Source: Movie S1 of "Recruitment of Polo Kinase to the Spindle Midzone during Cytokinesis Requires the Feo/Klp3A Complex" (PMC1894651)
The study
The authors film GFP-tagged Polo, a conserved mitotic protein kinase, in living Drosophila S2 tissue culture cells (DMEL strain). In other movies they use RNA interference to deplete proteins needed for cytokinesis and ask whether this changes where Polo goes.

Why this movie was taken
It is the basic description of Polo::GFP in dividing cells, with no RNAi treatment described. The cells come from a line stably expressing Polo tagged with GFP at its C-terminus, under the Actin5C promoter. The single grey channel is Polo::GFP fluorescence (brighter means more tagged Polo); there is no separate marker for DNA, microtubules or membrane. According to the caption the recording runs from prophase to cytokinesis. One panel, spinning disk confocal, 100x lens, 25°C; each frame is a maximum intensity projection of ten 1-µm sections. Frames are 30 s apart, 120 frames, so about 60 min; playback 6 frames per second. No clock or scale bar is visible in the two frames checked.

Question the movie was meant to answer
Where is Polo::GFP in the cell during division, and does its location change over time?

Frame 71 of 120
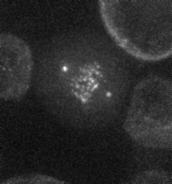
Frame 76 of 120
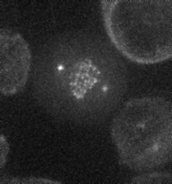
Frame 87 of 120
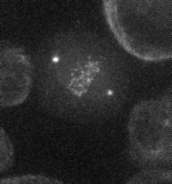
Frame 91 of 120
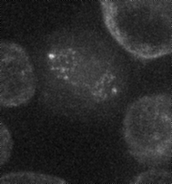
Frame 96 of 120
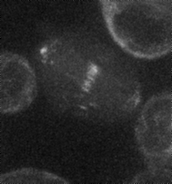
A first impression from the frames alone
A last bright Polo kinetochore may dim just before anaphase. Seen: a bright short row at this edge (frames 69-72) shrinks to one or two spots (75), fades into the array (76-79), and one conspicuously bright spot is present there at frame 82. It is gone at 86-87, and the array is opening by 89. The notes describe the row but not the brighter spot at 82. Established: Polo-family kinases are generally richer on kinetochores lacking stable, tension-bearing attachment. Inference: this could be a late-correcting kinetochore whose stabilisation preceded checkpoint release. Two overlapping spots in projection, or a focus change (the nearby centrosome is also bright at 82), could look the same.

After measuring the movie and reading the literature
Brief bright Polo spot, cause not settled
In one fly cell a Polo spot brightens for a single frame about three minutes before the chromosomes separate, but similar one-frame flashes occur earlier in this cell and in a second control cell, so it is more likely ordinary imaging flicker than the correction of a last faulty chromosome attachment.

The tests this idea most needs cannot be run here: there is no z-stack, centromere marker or checkpoint reporter. A control movie speaks against it.

Polo marks kinetochores, where chromosomes attach to the spindle. The first reader saw a bright row near one pole, then one bright spot shortly before anaphase, and asked whether it was a last attachment being corrected.

The row and the spot are there. The row is the brightest part of the array in frames 66-72 and blends in by 77-78. At frame 82 one spot reaches 139 grey levels, against 110 and 104 on either side, and outshines its nearest rival more than in any other of 55 frames. This is one event in one cell, about 3 min before the array opens.

Two details change. The flash lasts one frame at a position already brightest at 79-81. And a spot there remains the brightest in the array, though much weaker, through 83-88; Figure 1 at -00:30 still shows one. Whether these are the same kinetochore is not shown.

Flashes like this occur at other times. With careful registration, 2 of 115 bright spots here (frames 62, 82) and 3 of 85 in control S2 (frames 24, 33) exceed both neighbours in time by 25%. S2 has no dominant spot just before anaphase; S5 has a weak look-alike in an RNAi cell. Before-anaphase repetition is thus 1 of 3, weakly.

The cause is untested. Ordinary imaging fluctuation, from merging neighbours or 1-µm sampling, is favoured at about 60%: the blob is somewhat elongated, a longer row flanks it in time, and centrosomes also flicker. But several measurements go against this. The light-conservation test is too noisy to show merging, and fixed apertures brighten then fade with the spot. The spot changes more than either centrosome in comparable triplets. Few bright spots remain late, so a late flash is not trivially expected. From 82 to 86 the place loses 37% against 15% for the array, though movement may contribute.

The paper does not report single-kinetochore brightness, and Figures S1 and S2 do not show it. The nearest opened work, in fixed cells of the same kind, links active Polo's position to alignment but has no such time course.

Verdict: a real one-frame brightening, probably ordinary. Late correction is possible (about 10%) but unsupported. I withdraw my earlier claims of conserved light and of matching flashes at frames 53 and 54.

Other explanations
1. Late-correcting kinetochore with raised Polo, stabilised before checkpoint release (about 12%). For: most prominent spot in 55 frames; about 3 min before opening; local light rises and falls; weak look-alike in S5. Against: one frame; no excursion from the plate; S2 shows no such spot before anaphase; similar flashes mid-metaphase. Not tested: attachment, Mad2/BubR1.

2. True short-lived change in Polo amount, unrelated to attachment (about 15%). For: fixed-aperture rise. Against: no independent evidence; indistinguishable here from sampling.

3. Focus change of the whole cell (about 5%). For: right centrosome also bright at 82 (153, against 141 and 148). Against: its change is much smaller, and the array total barely moves (49,375, 50,265, 49,690).

4. Non-kinetochore particle or encoding artefact (about 8%). Against: spots lie there before and after; no duplicate frames; background stable.

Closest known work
Nearest opened: PMC3265468 (passages), Drosophila DMel-2 cells with Polo-GFP. Same: cell type, tag, Polo at kinetochores in prometaphase and metaphase; active Polo is at inner centromeres before alignment and only at kinetochores after. Differs: fixed cells, no single-kinetochore time course, no timing to anaphase.

PMC5433843 (passages): S2 cells; kinetochore Mps1 falls as microtubules attach, with some kept until anaphase. Differs: Mps1, not Polo.

PMC7608062 (passages): human cells; phosphatases remove PLK1 from the BUB complex to allow checkpoint silencing. Differs: nocodazole and drug conditions, population measures.

PMC7803464 opened, no matching passage; not used.

Left as new: only one unexplained one-frame brightening in one cell.

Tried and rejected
- Light-redistribution test as proof of merging: withdrawn; too noisy, and fixed apertures disagree.
- Claim of equal flashes at frames 53 and 54: withdrawn; images show those spots persist through 52-55, so they were registration slips. Frame 38 falls below 1.25 with better registration.
- Chance estimate of about one half for a late flash: withdrawn, because it used those slips and ignored that only 3 bright spots remain in frames 81-87.
- Statement that both centrosomes held steady during array dimming: withdrawn; the right one fell from 153 to 113.
- Brightest/second ratio was chosen after seeing the spot; on brightest/median, frame 82 is 14th of 55.
- Early automatic flash hits in S2, S4 and S5 included registration errors; replaced for S2 by a check, not redone for S4 and S5.

